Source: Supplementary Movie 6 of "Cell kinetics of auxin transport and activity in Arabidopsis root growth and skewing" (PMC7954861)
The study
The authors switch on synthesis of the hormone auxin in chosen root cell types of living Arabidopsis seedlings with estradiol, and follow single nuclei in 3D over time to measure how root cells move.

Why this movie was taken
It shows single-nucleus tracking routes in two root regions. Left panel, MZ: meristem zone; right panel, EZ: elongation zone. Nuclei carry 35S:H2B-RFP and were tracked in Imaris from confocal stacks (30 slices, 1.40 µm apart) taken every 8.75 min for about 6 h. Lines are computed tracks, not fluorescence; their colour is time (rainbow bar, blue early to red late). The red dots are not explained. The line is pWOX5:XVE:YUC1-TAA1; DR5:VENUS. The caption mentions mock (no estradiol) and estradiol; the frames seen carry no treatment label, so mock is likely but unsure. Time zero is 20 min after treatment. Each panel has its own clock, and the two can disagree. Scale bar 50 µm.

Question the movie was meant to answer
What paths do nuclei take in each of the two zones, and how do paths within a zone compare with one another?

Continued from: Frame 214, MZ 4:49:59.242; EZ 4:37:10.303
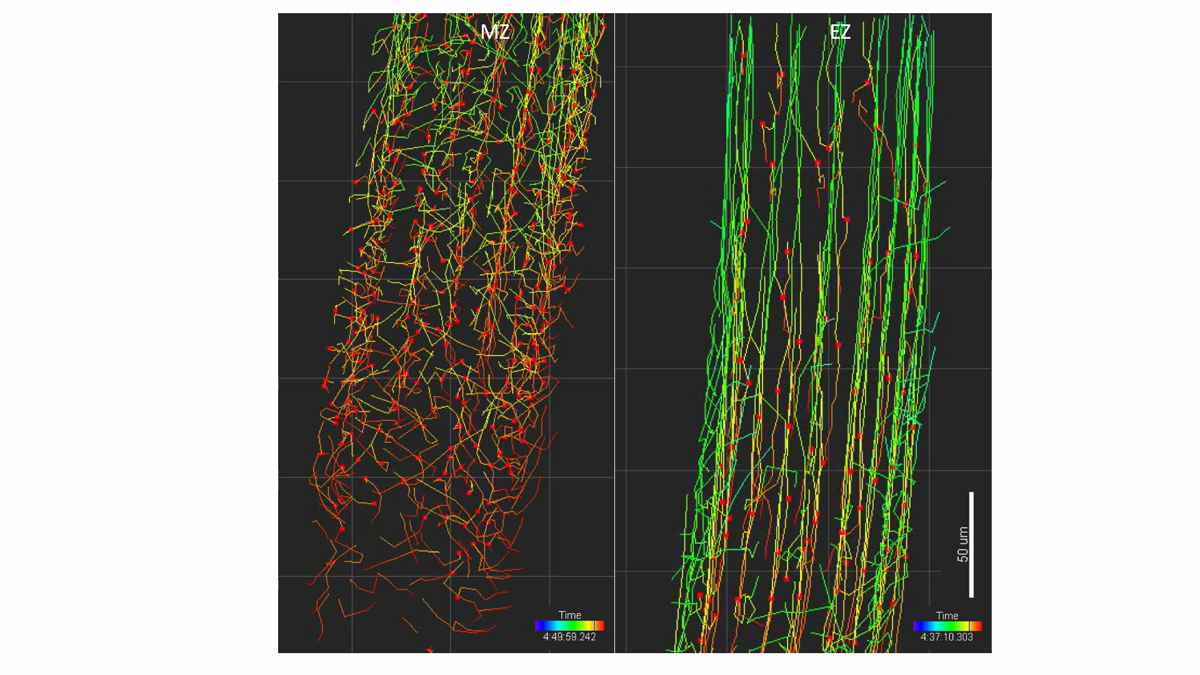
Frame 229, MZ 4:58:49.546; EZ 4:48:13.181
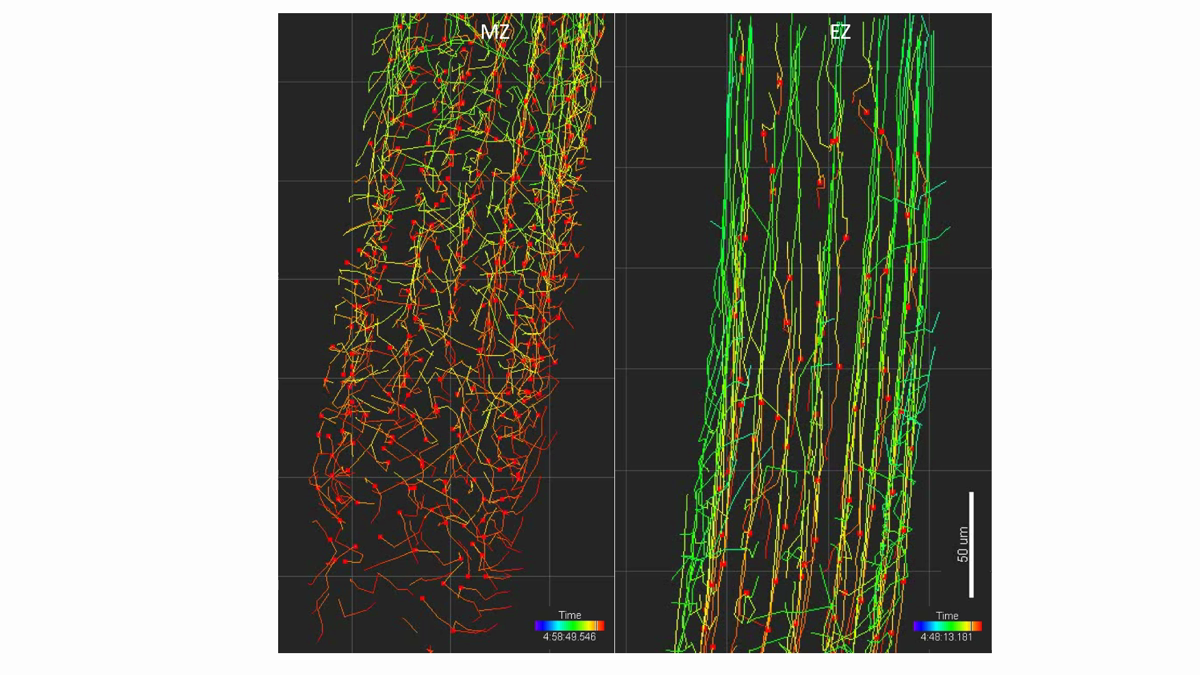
The elongation zone is probably moving tipward out of its imaged field. Tentatively paired nuclei near the shootward end move only about 2–5 µm in one stack, then 7–12 µm farther along and mostly 9–13 µm midway, less than the 13–15 µm seen midway earlier. In growing roots this zone travels with the tip, leaving maturing, barely expanding cells behind. A fixed field would therefore hold progressively older tissue, with less expansion behind each point. The root's own slowing adds to this, but is smaller: the steps at the tipward end are still about 14 µm.

One shootward nucleus leaps about 14 µm while its neighbours hardly move, so pairing errors or nuclear shifts inside cells still blur the gradient.

The meristem advances as a group by about 15.5 µm, slightly less than in the previous stack. Its leader is again found one such step farther on, although the drawn routes do not follow it, and the main group fills more late-coded routes.

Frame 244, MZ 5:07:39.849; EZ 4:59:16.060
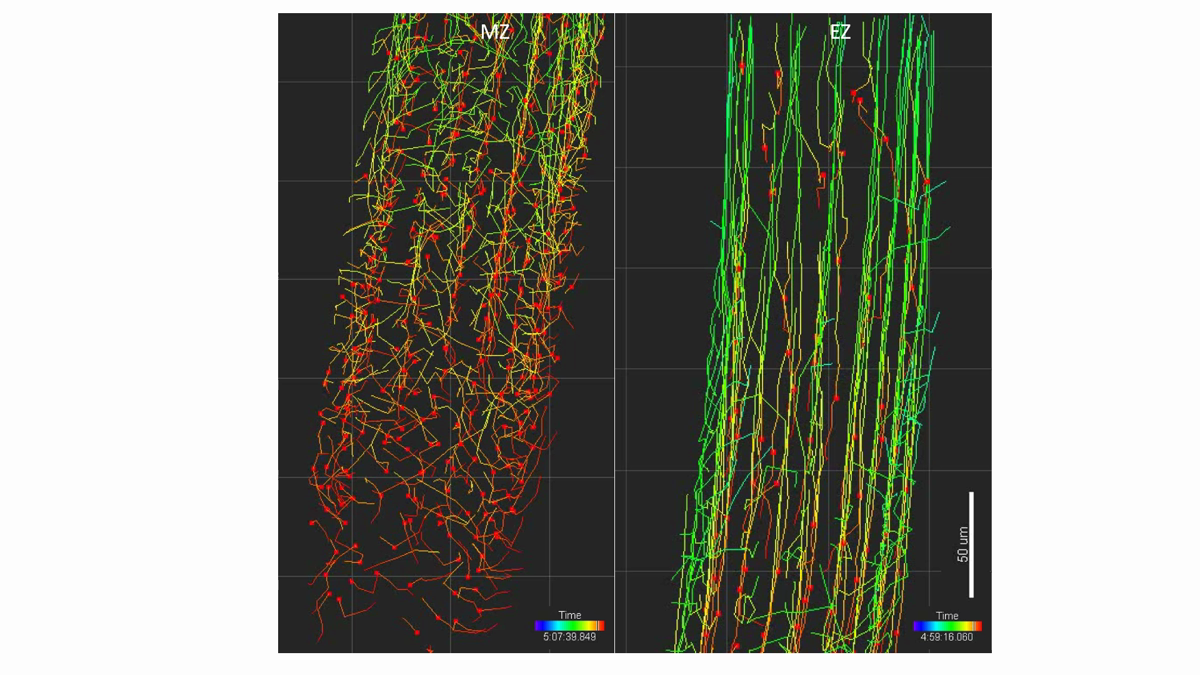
The shootward part of the elongation-zone field is coming to rest, while cells farther tipward still stretch. This span holds two stacks, and in each of them nuclei move only about 1–3 µm near the shootward end, 4–5 µm farther along, 6–9 µm midway and 11–15 µm toward the tipward end. All levels but the last move less than before, which supports growing tissue leaving the field and older cells staying behind in it.

At the shootward end, three inner nuclei finish the two stacks about 3–6 µm shootward of where they began, while neighbours advance slightly. Walled cells cannot retreat past bonded neighbours, so either the nuclei shift inside their long cells or the pairing is wrong. Plant nuclei are known to be moved actively within cells, as in root hairs [PMC3982112]; such movement would matter most here, where growth adds little displacement.

The meristem advances as a group by about 16 µm in its own stack, hardly different from the last one. Its nuclei now occupy much of the tipmost late-coded routes.

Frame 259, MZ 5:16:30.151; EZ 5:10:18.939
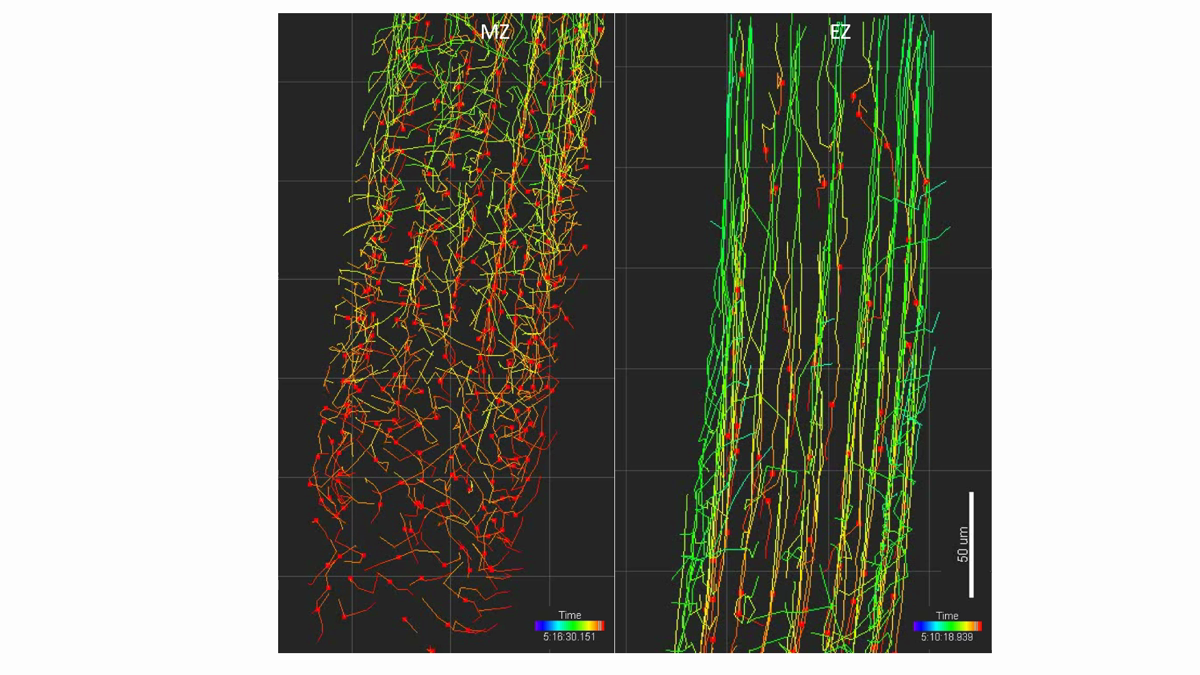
Cells at the shootward end of the elongation zone have probably almost stopped expanding. Over one stack, most separable nuclei there move only about 0–4 µm tipward. The three nuclei that seemed to retreat last time now come forward again by about 4–7 µm, more than their neighbours. Such back-and-forth movement fits nuclei wandering inside nearly stationary cells better than growth, although wrong pairing remains possible. Late-coded route segments at this level are also short and kinked, whereas earlier ones run straight through it, as expected if maturing cells are left behind by the advancing tip.

Stretching continues farther on: nuclei move about 3–8 µm midway and 10–12 µm toward the tipward end.

The meristem still advances about 15.5 µm per stack, more than any level of the elongation-zone field. If the two panels show one root, cells between this field and the meristem must now be supplying part of the expansion that moves the tip.

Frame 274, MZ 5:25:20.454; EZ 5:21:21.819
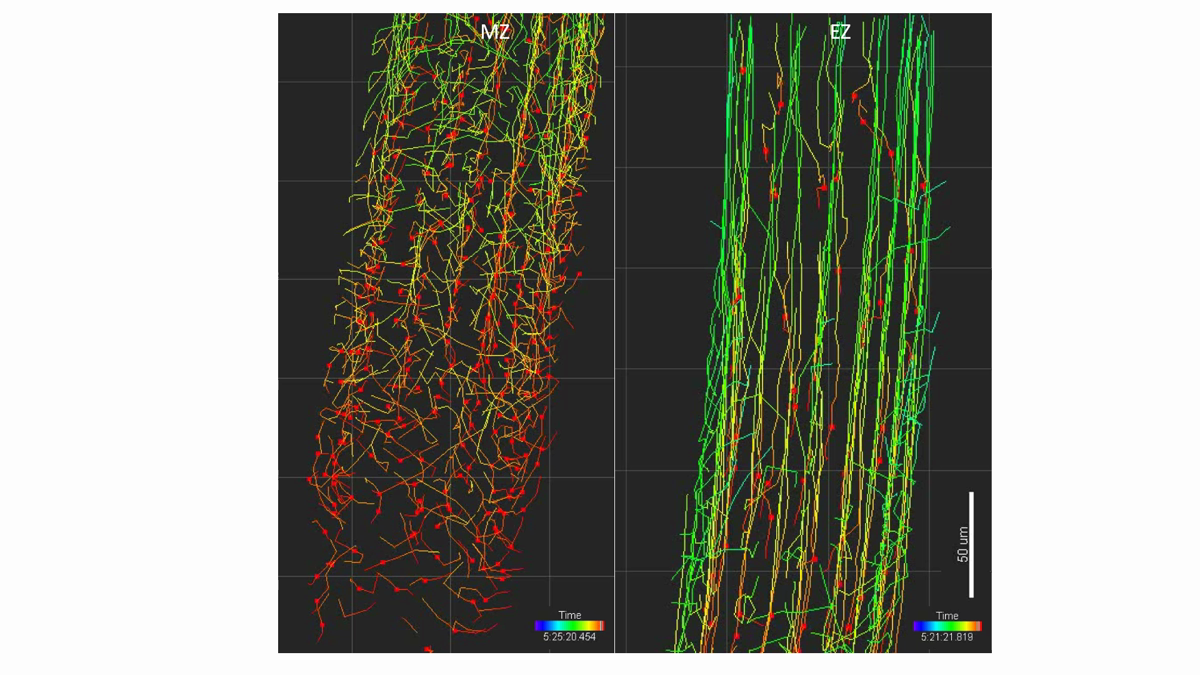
Cells at the shootward end of the elongation zone have probably almost stopped elongating, because the same limited movement now persists. Most separable nuclei there move only about 0–6 µm. One moves about 10 µm; it is the nucleus that had stepped back farthest and then forward, so it is probably still shifting inside its cell. Farther tipward, expansion still adds up: nuclei advance about 4–8 µm midway and 9–12 µm toward the tipward end. Neighbouring files at one level differ by several micrometres in places. Walls should prevent files from slipping like that, so nuclear wandering or mispairing is likelier than different growth rates.

The meristem is still pushed tipward, but by only about 14.5 µm in its stack, a further small drop in a decline that has run since about 4:00. Expansion in the root as a whole is therefore probably weakening slowly. The nuclei move almost as one block, and the group now occupies the last parts of many late-coded routes.

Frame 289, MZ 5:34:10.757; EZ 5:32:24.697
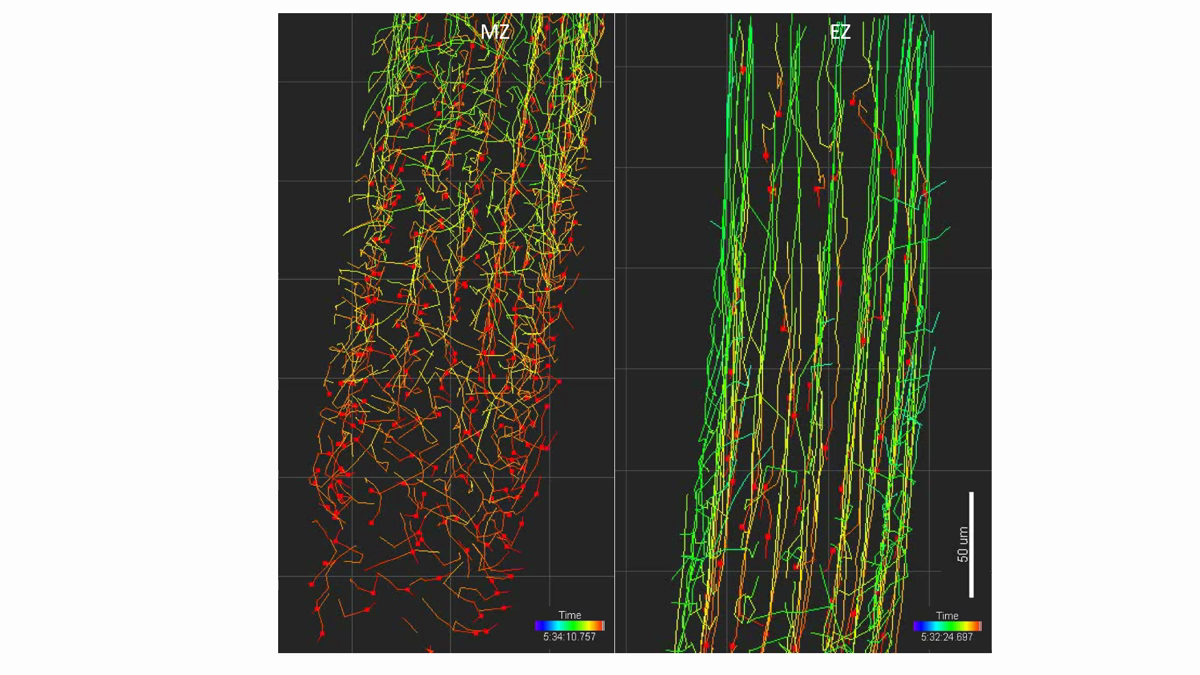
Non-expanding tissue probably now fills more of the imaged elongation zone. Most separable nuclei at its shootward end again move only about 0–5 µm, although one near a flank moves about 9 µm. The weak movement now reaches midway, where nuclei mostly move 2–7 µm; only toward the tipward end do they still make about 9–10 µm. That is expected if maturing cells are left behind while the growing region travels with the tip.

The meristem still travels tipward by about 14.5 µm in its own stack, so cells expanding beyond the elongation-zone view must be pushing it. It is also changing its heading slightly. Until now all its nuclei drifted about 2–3 µm per stack toward the side to which the root leans. Now the shootward nuclei still do so, whereas those in the tip half move almost straight. The tip is therefore bending back a little, by something under 1° in this stack. Slightly unequal growth on the two flanks could do this, but the cause is not visible. The tipmost nucleus is no longer seen; one normal step would have carried it out of the field.

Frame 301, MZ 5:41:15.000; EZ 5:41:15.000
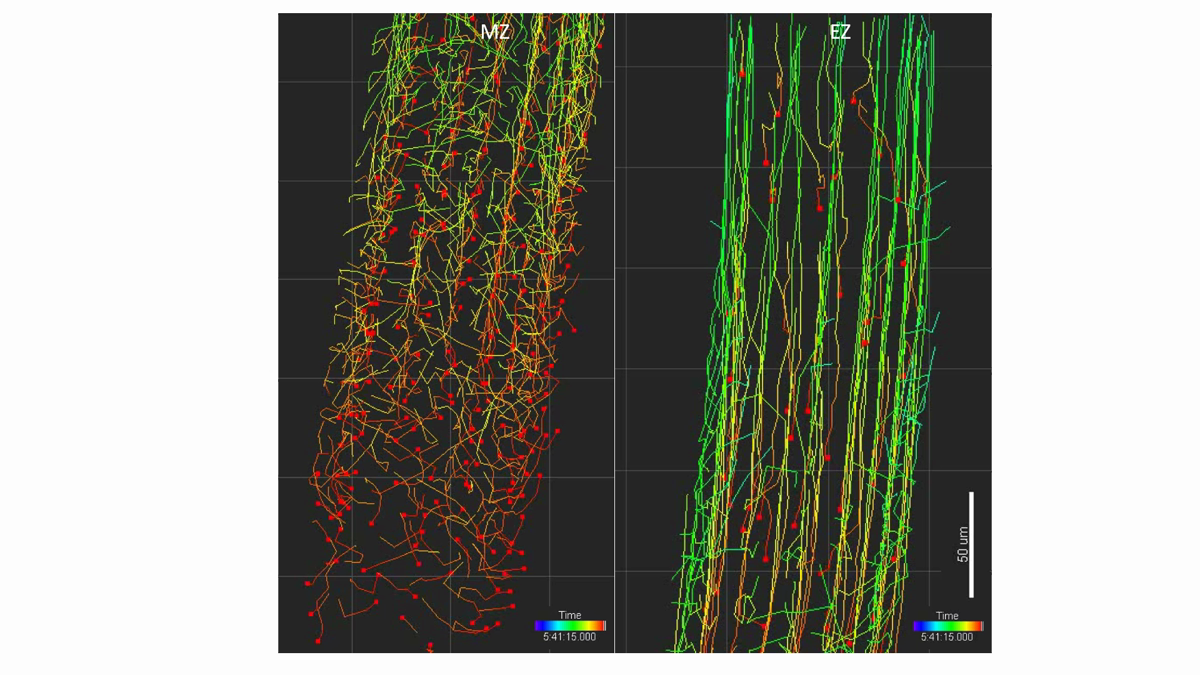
The meristem is carried tipward to the end of its tracked routes, still as one tissue. Both clocks now read 5:41:15, and many dots sit on late-coded route ends, which supports reading them as current nuclear positions. The nuclei shift together by about 14 µm in the last stack, or 1.6 µm/min, against about 20 µm before 4:00, so the tip has slowed by roughly 30%. The tip half again moves straight while the shootward part keeps its sideways drift, so the small change of heading persists.

In the elongation zone, two more stacks pass. Cells at the shootward end add almost nothing, 0–3 µm per stack for most nuclei, with 1–6 µm midway and 5–8 µm at the tipward end. That is about half the meristem's step, so much of the active expansion has moved tipward of this field.

Overall, elongation-zone routes stay parallel because files are cemented together, and they follow real nuclei well enough to be trusted. The meristem's do not: nuclei are carried two to three times their own spacing between stacks, and the drawn links hardly ever match that shared step. Its jaggedness is therefore probably almost all mislinking, laid over a smooth tipward drift.

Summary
Root cells shootward of the meristem expand along the root axis, and because walls cement neighbours together, that expansion pushes the tissue ahead tipward. The H2B-RFP nuclei report this transport, not auxin level. Routes are drawn in advance; the red dots probably mark current nuclei, updated once per 8.75-min stack. On the meristem clock, nuclei occupy mainly the shootward half at 4:11, extend well into late-coded routes by 4:41 and reach the tipmost ones by 5:07. They move almost as one block, about 20 µm per stack before 4:00 but only 14 µm by 5:41 (2.3 to 1.6 µm/min, assuming a shared scale), so growth slows gradually by about 30%.

The elongation-zone field changes its state. At 3:06 nuclei at nearly all levels move about 22 µm per stack, so the tissue is carried without stretching. From about 3:30 the shootward end lags and a gradient spreads: 12 to 19 µm per stack along the field at 3:57, and 4 to 16 µm at 4:26, a stretch of roughly 40–45% per hour. From about 5:00 most shootward nuclei move only 0–5 µm, as maturing cells are left behind by the tip. The frames carry no treatment label, but this pace matches the study's untreated root and is several times that of its estradiol-treated WOX5 root, so mock is very probable. Auxin's effect cannot be judged from this movie alone.

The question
The movie answers this well for the elongation zone and poorly for the meristem. Elongation-zone routes are long, straight and nearly parallel along cell files, with sideways links at the flanks and late, kinked segments shootward. About two thirds of the nuclear steps expected from the local growth profile are joined by a drawn line there, so the paths are broadly real. Meristem routes are short, jagged and unlike one another, but that is probably almost all mislinking. Nuclei 6–7 µm apart are carried 14–20 µm between stacks, and toward the tip only about 1% of nuclei matched by that shared step are joined by a line, no more than by chance. The true meristem paths are probably smooth, parallel and tipward, with a slight sideways lean. The 4:11, 4:41, 5:07 and 5:41 frames show that shared drift. Projection hides depth, and individual meristem paths remain unresolved.

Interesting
First, shootward elongation-zone nuclei nearly stall from about 5:00 while the meristem still advances about 15 µm per stack. The growth zone probably travels with the tip, leaving maturing cells behind. I am fairly confident; imaging both zones in one root while following the tip, with labelled walls, would test it.

Second, three shootward nuclei step back 3–6 µm between 4:48 and 4:59, then come forward again by 4–7 µm at 5:10. Nuclei may wander inside long, nearly stationary cells, but wrong pairing could look the same. Confidence is low to moderate. Faster imaging with a membrane marker, with and without actin disruption, would separate these.

Third, from 5:34 the tip half of the meristem stops drifting sideways while its shootward part continues, so the tip bends back slightly, by under 1° per stack. This could be part of the root's skewing. Confidence is moderate, because it shows in only two stacks; longer tracking of the tip would decide.

Fourth, the median gap between marked elongation-zone nuclei along a file grows from about 32 µm at 3:48 to 50 µm at 4:59 and over 70 µm at the end. Longer cells would do this, but the number of marked nuclei also falls by more than half, so lost detection may contribute. Cell lengths and full-depth raw nuclear counts would decide.

